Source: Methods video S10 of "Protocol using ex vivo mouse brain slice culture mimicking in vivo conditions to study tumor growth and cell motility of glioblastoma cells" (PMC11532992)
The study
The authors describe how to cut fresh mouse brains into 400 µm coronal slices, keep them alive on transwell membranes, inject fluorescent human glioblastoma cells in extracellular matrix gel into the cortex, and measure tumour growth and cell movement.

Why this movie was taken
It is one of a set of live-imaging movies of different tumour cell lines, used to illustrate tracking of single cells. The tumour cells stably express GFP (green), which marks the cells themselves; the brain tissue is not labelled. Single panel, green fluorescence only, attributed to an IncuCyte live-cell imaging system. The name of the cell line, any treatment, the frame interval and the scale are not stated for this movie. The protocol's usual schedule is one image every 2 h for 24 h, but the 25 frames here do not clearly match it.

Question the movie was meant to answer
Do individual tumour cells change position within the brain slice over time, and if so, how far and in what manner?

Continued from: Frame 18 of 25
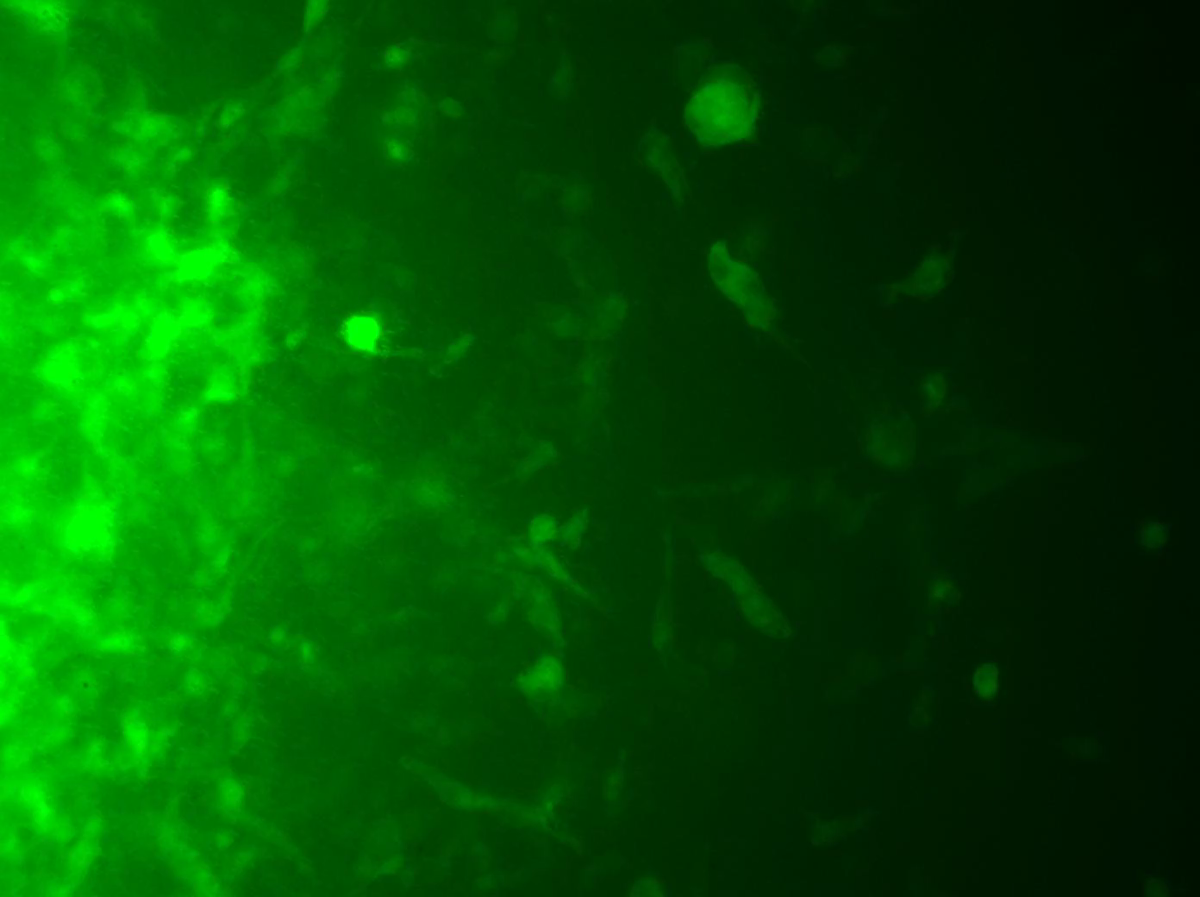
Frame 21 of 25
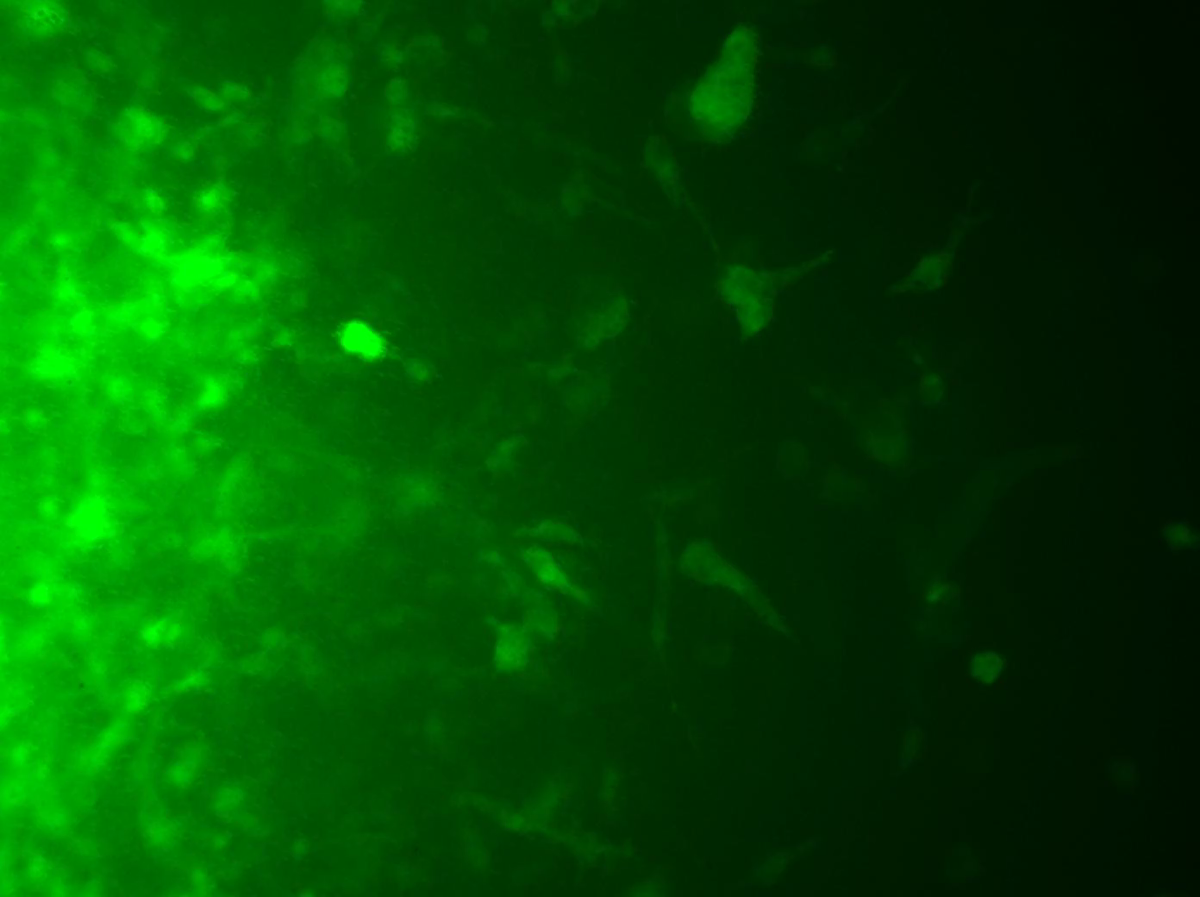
The tumour cells are again choosing new fronts, and travel comes in bursts. The rounded pair sent out one broad lobe, then stretched away behind it while its rear stayed put. Its dimmer flank went on circling in the same sense, by about another half turn. Two cells sliding over each other would do this, though one cell of uneven thickness might look similar; neither reading suggests the earlier rounding was mitotic. The elongated cell below first contracted into a wedge, then quickly grew a narrow process sideways, consistent with collapse of one actin front and assembly of another.

The small compact cell at the outer field edge made one outward jump of just over a diameter, then turned and slid sideways by nearly a diameter. Nearer the chain, a sausage-shaped cell massed its body at the end facing the tumour mass while its opposite end thinned into a still-anchored tail, suggesting that adhesion release now limits its travel.

The former patchy migrant moved closer to the very bright cell, which bulged toward it and became oval. A faint thread also shows on the bright cell's far side, toward the mass. The migrant's process may already pass beneath; attraction, traction through a thread or early division are also possible, but no daughter has separated.

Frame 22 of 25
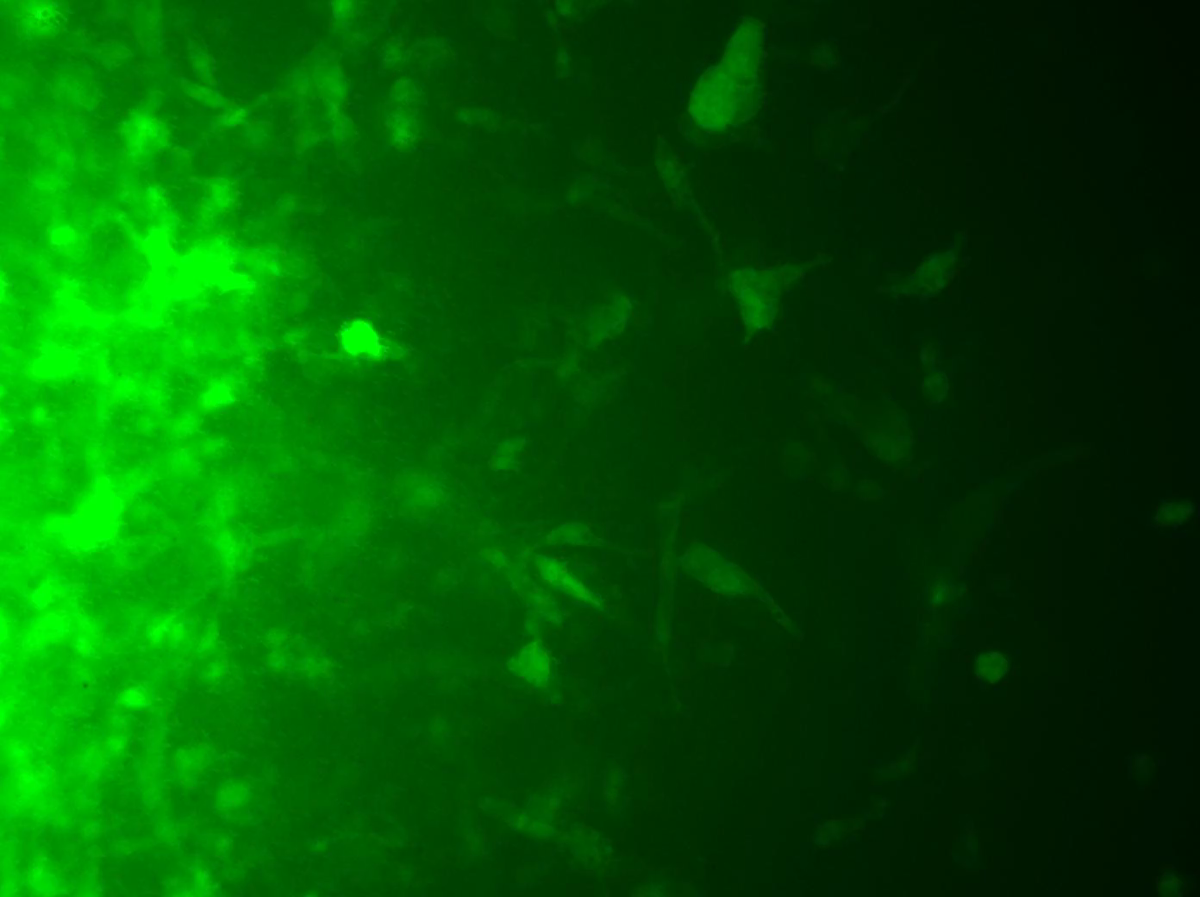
The migrant that was closing on the very bright cell now lies against or partly beneath it. Its body shows as a dim wedge on the bright cell's outer side, and the faint thread on the opposite side, pointing toward the mass, is now distinct. The simplest reading is that the migrant is sliding past with its leading process ahead of it, although the bright cell could have made the process itself. The bright cell has lost its bulge and rounded again without a daughter, which weakens early division as the explanation.

Inside the mass, two clusters look broader and more star-like, but the whole field brightened by about a tenth, so this is probably display or exposure. Arms in the upper cluster were already present, and renewed protrusion cannot be claimed. Below the chain, the blocky cell moved a fraction of its length and became angular, while a chain cell stretched into a spindle. The sausage-shaped cell kept its long tail and barely travelled, consistent with a rear still anchored. The compact cell at the outer field edge slid further sideways. The large pair narrowed at a waist within its brighter part, its rear holding, while its dimmer flank moved on around it.

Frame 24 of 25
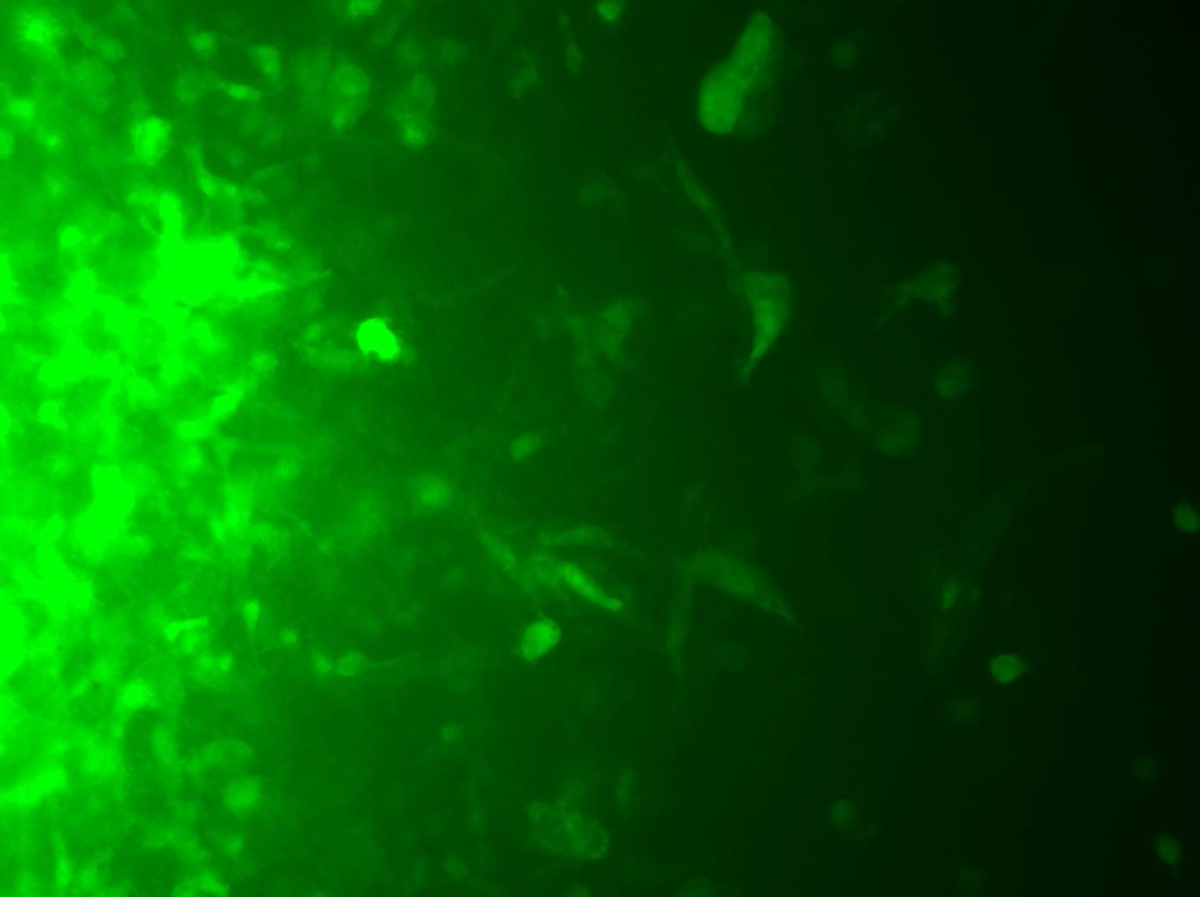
The migrant has probably carried on past the very bright cell: its dim wedge on the outer side shrank while the process on the mass side first persisted and then thickened, as expected if cytoplasm flowed into a leading process. The bright cell became oval but again produced no daughter.

Elsewhere, cells mostly reset their polarity. The large angular cell beyond the chain absorbed its outer side process while its opposite taper lengthened, and its neighbour withdrew one tip as the process on the other end persisted; one front probably lost actin support as the other was favoured. The blocky cell rounded beneath a thin link to the chain. The sausage-shaped cell's tail shortened and thickened as bulk shifted into it, so that end was not simply a rear awaiting release. At the mass edge, a compact cell appears to have stretched into a spindle.

A small displacement shared by most cells is probably slice or stage drift, so the compact outer cells show little independent travel.

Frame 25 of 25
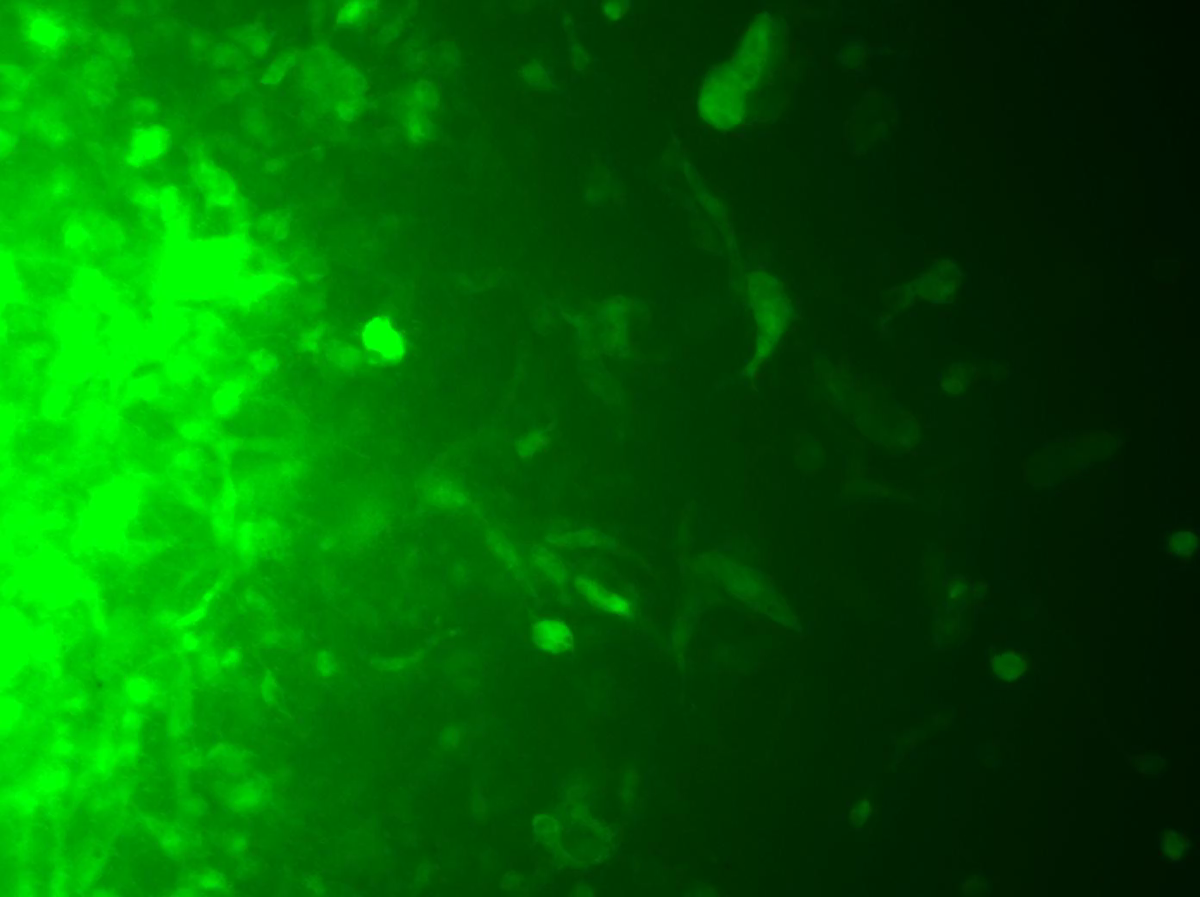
Process-first migration is still running at the end, and several cells have now moved their bulk into an extended front. Beside the very bright cell, the outer dim wedge is gone and a rounded body lies on the mass side, where the process had thickened. This supports the migrant having slid past, although its overlap with the bright cell keeps the link provisional. Near the mass, a compact cell followed its thin outward process and became a curved spindle. Farther out, a very long, faint cell appears to have gathered into an oval at its outer tip, probably by contracting its rear.

A compact cell at the outer field edge moved sideways by about a diameter while its neighbours barely shifted, so independent travel there has not stopped. The waist within the large pair's brighter part tightened, but its halves remain joined and a dimmer flank still lies alongside.

Overall, individual cells do relocate, in bursts and in different directions, while many only reshape; without a scale, absolute distances remain unknown.

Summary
GFP-labelled glioblastoma cells leave, probe around and rejoin a crowded tumour mass in living cortex. Single cells appear to move in a cycle: a thin process extends, probably by actin assembly, and the body then follows, probably pulled by actomyosin. In frames 1–3 the outlying cells mostly protruded and retracted, with little net travel. By frames 6–9 edge cells were moving their bodies into earlier processes. From frame 9 to frame 15 polarity proved reversible: a distant cell travelled inward by at least one body length, and an edge cell completed an outward step, rounded, and probably stepped back to the mass. Over frames 5–12 two large outlying cells came together into one outline and stayed so. Through frames 18–24 cells alternated bursts, pauses and front switching, and one migrant probably slid past the very bright, nearly stationary cell, seeming to finish on its mass side by frame 25. Cells inside the mass also rearranged. No division was confirmed. The field brightens almost uniformly from frame 22, so the brighter mass cannot be read as growth.

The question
The movie answers it partly. Individual cells do change position, because neighbours moved in different directions while the field as a whole shifted only slightly until frame 22, which slice drift cannot explain. The edge cell moved about four rounded-cell diameters outward over frames 6–11 and probably nearly as far back by frame 13. The sausage-shaped cell moved inward by about two body lengths over frames 7–18. One small outer cell moved outward by about seven diameters over frames 6–19, if it is a single cell throughout, sometimes without a visible process. The very bright cell stayed within about half a diameter of its start once drift is removed. A compact outer cell wandered about one and a half diameters sideways and returned, so endpoints alone would miss its motion. Absolute distance and speed are unknown without scale or interval, and focus loss and overlap leave several tracks provisional.

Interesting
1. Some cells travelled toward the mass, and one reversed. Invasion may be a two-way search along tissue tracks rather than steady dispersal; in other slices, glioma stem cells moved to and fro in the corpus callosum (PMC6503361) and patient-derived cells switched between migration modes (PMC13728213). Reversal is fairly certain, but the track idea is a guess. Label vessels, astrocytes and axons, then track cells in three dimensions.

2. Persistently stationary cells shared the tissue with movers. The very bright cell kept remodelling its surface, with a spiky fringe at frames 11–15, yet barely travelled. It could be weakly adherent, stressed or in a non-migratory state. Its immobility is well supported, its cause is not. Combine a death dye, a cell-cycle reporter and adhesion staining.

3. The long spindle and the fork-tailed cell joined into one teardrop carrying about their combined GFP signal. From frame 14 to frame 25 its dimmer flank moved round it in one sense, about one and a half turns. The cells may be crawling around each other; fusion, or one cell reshaping while the other lies above it, could look similar. The joining is well supported, the circling moderately. The late waist in its brighter part may be squeezing, overlap or unfinished division. Label the two cells in different colours, with a nuclear marker, and image in three dimensions.

